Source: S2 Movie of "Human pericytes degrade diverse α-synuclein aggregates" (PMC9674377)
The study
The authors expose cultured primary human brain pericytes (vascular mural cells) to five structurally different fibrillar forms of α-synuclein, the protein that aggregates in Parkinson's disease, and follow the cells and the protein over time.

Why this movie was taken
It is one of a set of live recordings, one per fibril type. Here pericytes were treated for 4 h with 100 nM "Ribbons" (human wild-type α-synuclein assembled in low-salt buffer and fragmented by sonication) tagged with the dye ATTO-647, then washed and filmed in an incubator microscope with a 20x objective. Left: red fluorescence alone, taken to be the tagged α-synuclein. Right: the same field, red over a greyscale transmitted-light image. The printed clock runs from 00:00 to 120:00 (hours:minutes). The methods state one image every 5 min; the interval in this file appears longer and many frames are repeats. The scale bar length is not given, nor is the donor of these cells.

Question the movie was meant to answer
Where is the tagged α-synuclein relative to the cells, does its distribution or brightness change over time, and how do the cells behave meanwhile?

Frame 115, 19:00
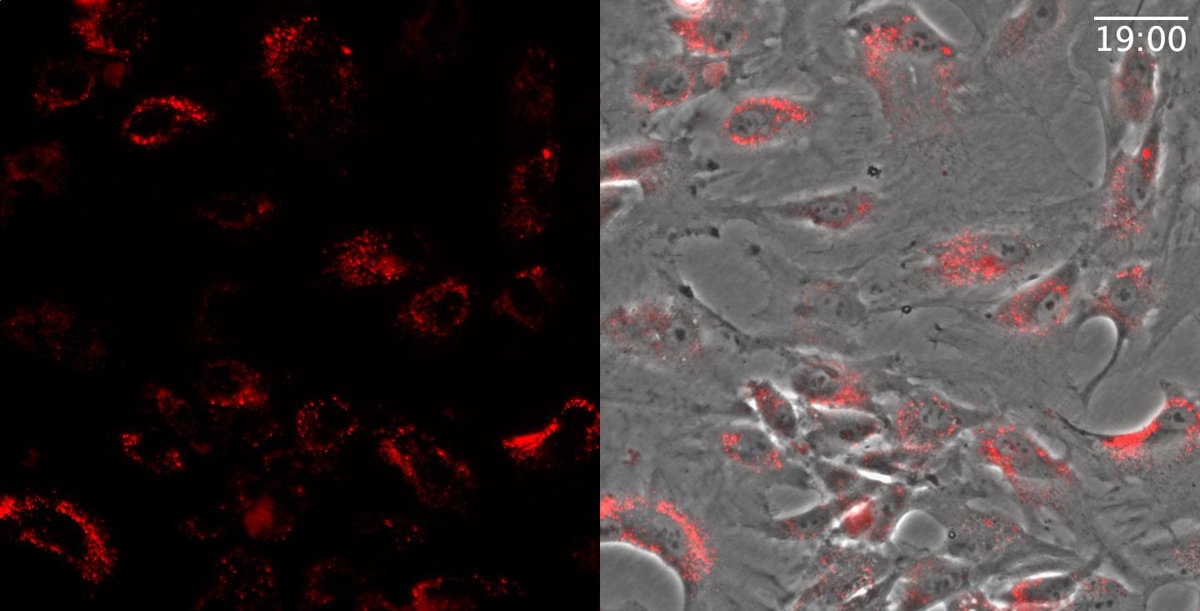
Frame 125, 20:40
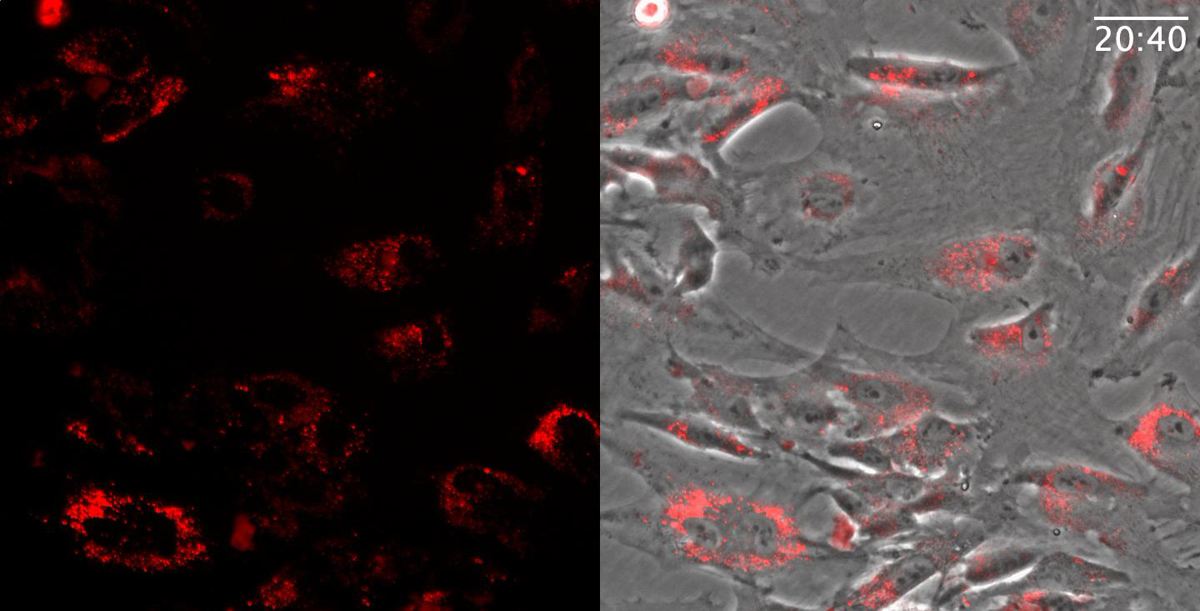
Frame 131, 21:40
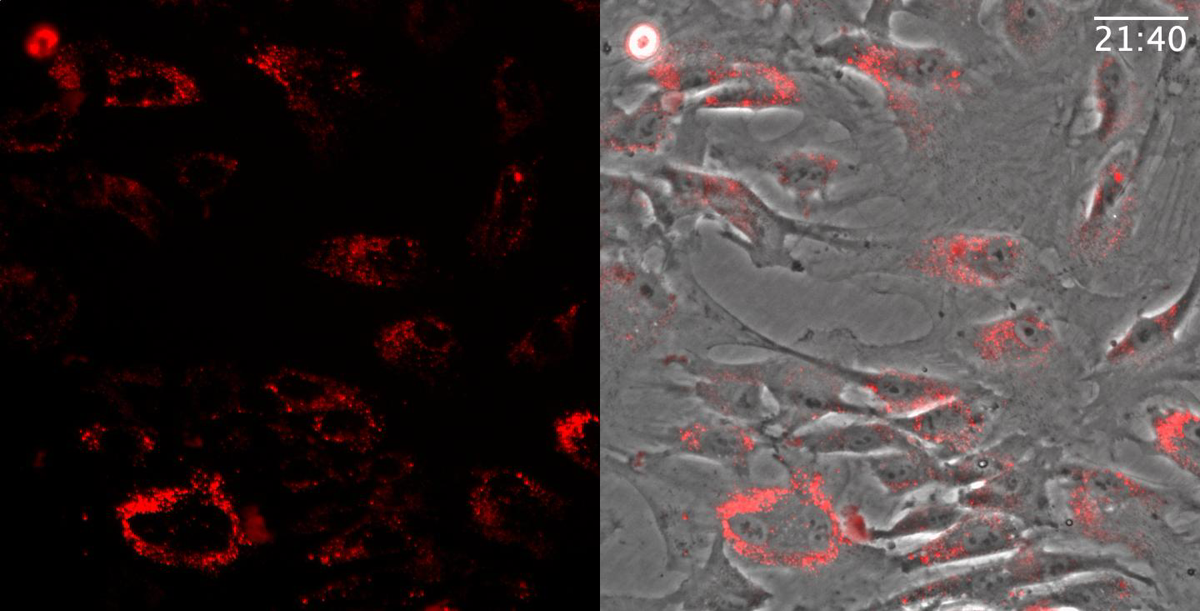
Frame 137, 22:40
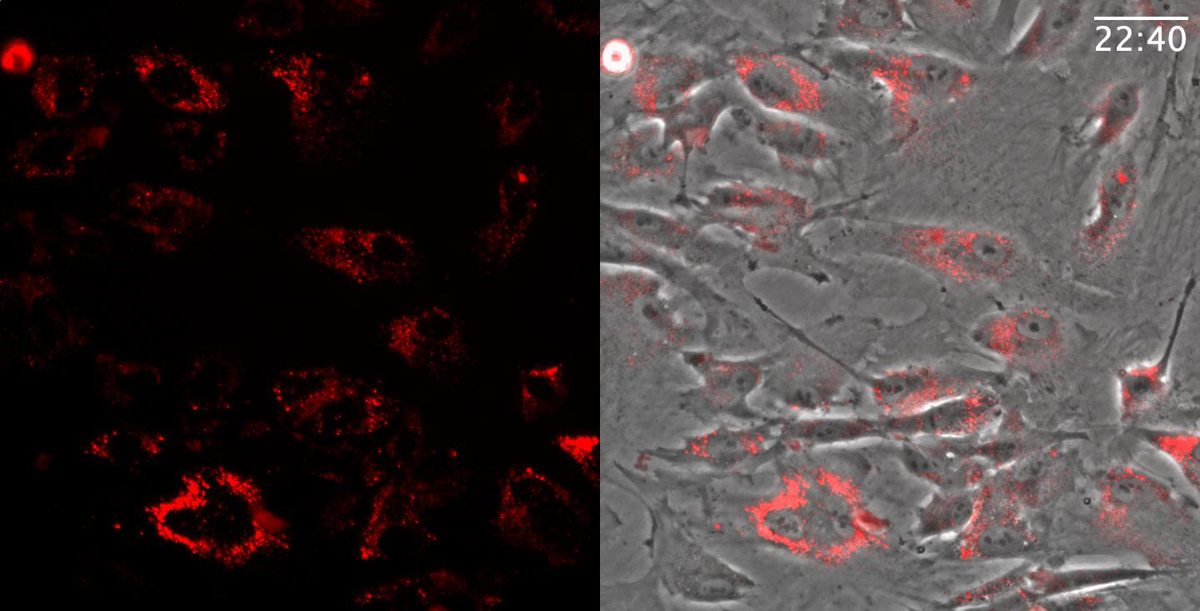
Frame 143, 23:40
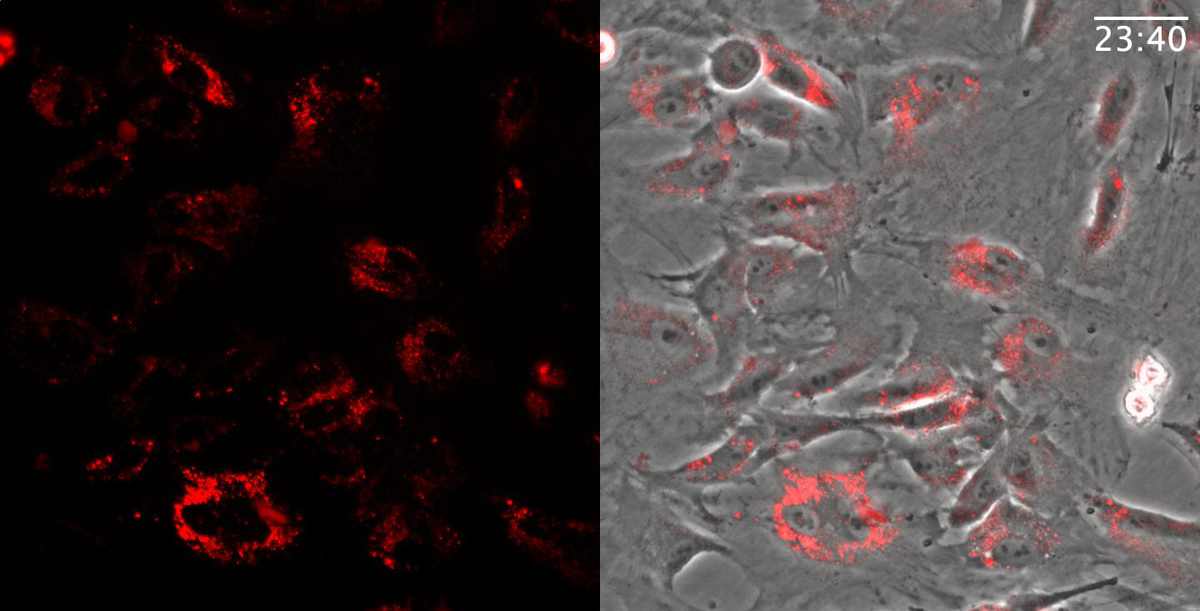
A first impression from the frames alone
A smooth labelled body appears to emerge from a pericyte's dense cargo cluster, separates and crosses a neighbour without being kept. Seen: a denser, hazier spot lies within this cell's perinuclear grains near 19:00. By 23:40-24:40 it is a smooth lobe at one side of the cluster. At 26:00 it stands apart at the trailing tip, at 27:20 it is a separate rounded piece, and by 35:20 it has passed over the neighbour and is clear of it. Established: some neurons and cardiomyocytes expel large membrane-bound packages of aggregates or organelles (exophers). Inference: the pericyte may discard concentrated cargo in bulk as an alternative to lysosomal degradation, and neighbours may not readily take it up. The main alternative is debris that lay on the dorsal surface from the start and was moved by actin flow. The smooth texture, unlike granular cargo, fits that debris reading too.

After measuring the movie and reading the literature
Labelled body was already there, not budded off
A smooth fluorescent lump that seems to be expelled by one brain pericyte at about 25 hours was already visible beside that cell's fluorescent grains from 1.3 hours, so the film shows an existing lump parting from a cell and not a new package being made.

The reader saw a smooth fluorescent lump appear in a pericyte's perinuclear grains at about 19 h, reach one side by 24 h, stand free at 26-28 h, and pass a neighbour by 35 h. That sequence is in the pixels. It is one event in one cell. The lump is round, about 12-18 px across, and smoother than the grains in 33 of 34 measured frames (0.03-0.08 against about 0.2). It is usually dark in phase contrast too, so it is an object and not just a bright patch of grains.

The step that matters, emergence from the cell's cargo, fails. Followed backwards, the lump is already beside this cell's grains at 1.3 h, and stays there through 8 h. From 8.7 to 11.0 h it sits at the cell's edge outside the grains: separate at half-maximum in 8 of 8 frames, and at a stricter threshold in 4 of 8. Its half-maximum area then, 188-213 px, overlaps that after the supposed extrusion, 162-273 px. The cell then turns and the lump slides back among the grains, where a phase-dark spot marks it. The first reader's stretch starts after this, so a returning object looked new.

Some measurements do not help. The lump joins the grains at threshold in frames 31 and 37, its red signal rises by about three quarters between 10 and 25 h, and the tracking is weakest at frames 93-113. Focus and nearby grains could explain the rise, but I could not test that.

Seen: the body pre-dates the apparent budding. Not tested: what it is, where it came from, and whether it rode on top or inside; being outside the grains is not proof of being outside the membrane. My inference is a dye-bearing remnant left behind as the cell narrowed and turned. Other smooth red bodies are in the first frame, and one remains nearly still to the end. The source paper mentions fluorescent debris in untreated cultures. Engulfment before filming with later release stays possible.

No extrusion was seen in sampled frames of five other movies; S5 has a few similar bodies, untracked. There is no untreated film. The parts of the paper I read and the figures I opened, 1 and 3, show no such release. Worm exophers, the nearest opened work, are filmed as they bud; here the budding is missing, so nothing new is left. A membrane dye with z-stacks started before treatment would settle inside versus on top.

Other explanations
1. De novo budding of concentrated cargo at 19-25 h (exopher-like): contradicted by a similar-sized body beside the cell's grains from 1.3 h and outside them at 8.7-11.0 h. The later red increase would fit added cargo but is uncontrolled. About 3%.
2. The cell engulfed the body before or during treatment and later released it whole: not excluded, since it lay within the cell outline at about 12-24 h; surface carriage gives the same pictures. About 15%.
3. Cell A extruded it before 1.3 h and it stayed attached: not testable, because before frame 9 it is merged with grains near the frame edge. About 8%.
4. Two bodies, one lost and one new: size and texture are similar and I saw no frame with two; the weak stretch is frames 93-113. About 3%.
5. Splice, drift or compression artefact: red panel and phase agree and sampled frames change gradually. Under 1%.

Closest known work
Nearest opened: PMC10023159 (passages). C. elegans neurons bud exophers, which neighbouring skin cells engulf and break up. Same: a large round body parts from one cell and meets a neighbour. Different: budding is filmed there; here the body pre-exists. Nothing is left as new once budding is removed. Abstracts only: PMC8339713 and PMC10366101 (muscle and neuronal exophers); PMC9569325 (pericytes take up and degrade α-syn but succumb to apoptosis under stress, which makes dye-bearing remnants plausible); PMC8527836 (microglia pass α-syn through nanotubes); PMC6962235 (phagocytosis of necrotic debris, review). My first submission also mentioned an id beginning PMC11386585; that was an error, it came from no search, and it is withdrawn.

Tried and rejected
An automatic blob ranking mixed the body with others and could not follow it, so positions were read from zoomed montages and refined locally. Interpolated positions drifted off the body; checks use refined single-frame positions. The first census returned no output and was rerun with lighter filters. Census numbers are weak: S2 is inflated by one nearly still body, and hits in other movies are mostly flat cytoplasm. Checked whether phase darkness is only the red overlay: grey falls somewhat wherever red is bright, but the body is darker than that in most frames, not in 2 of 34.

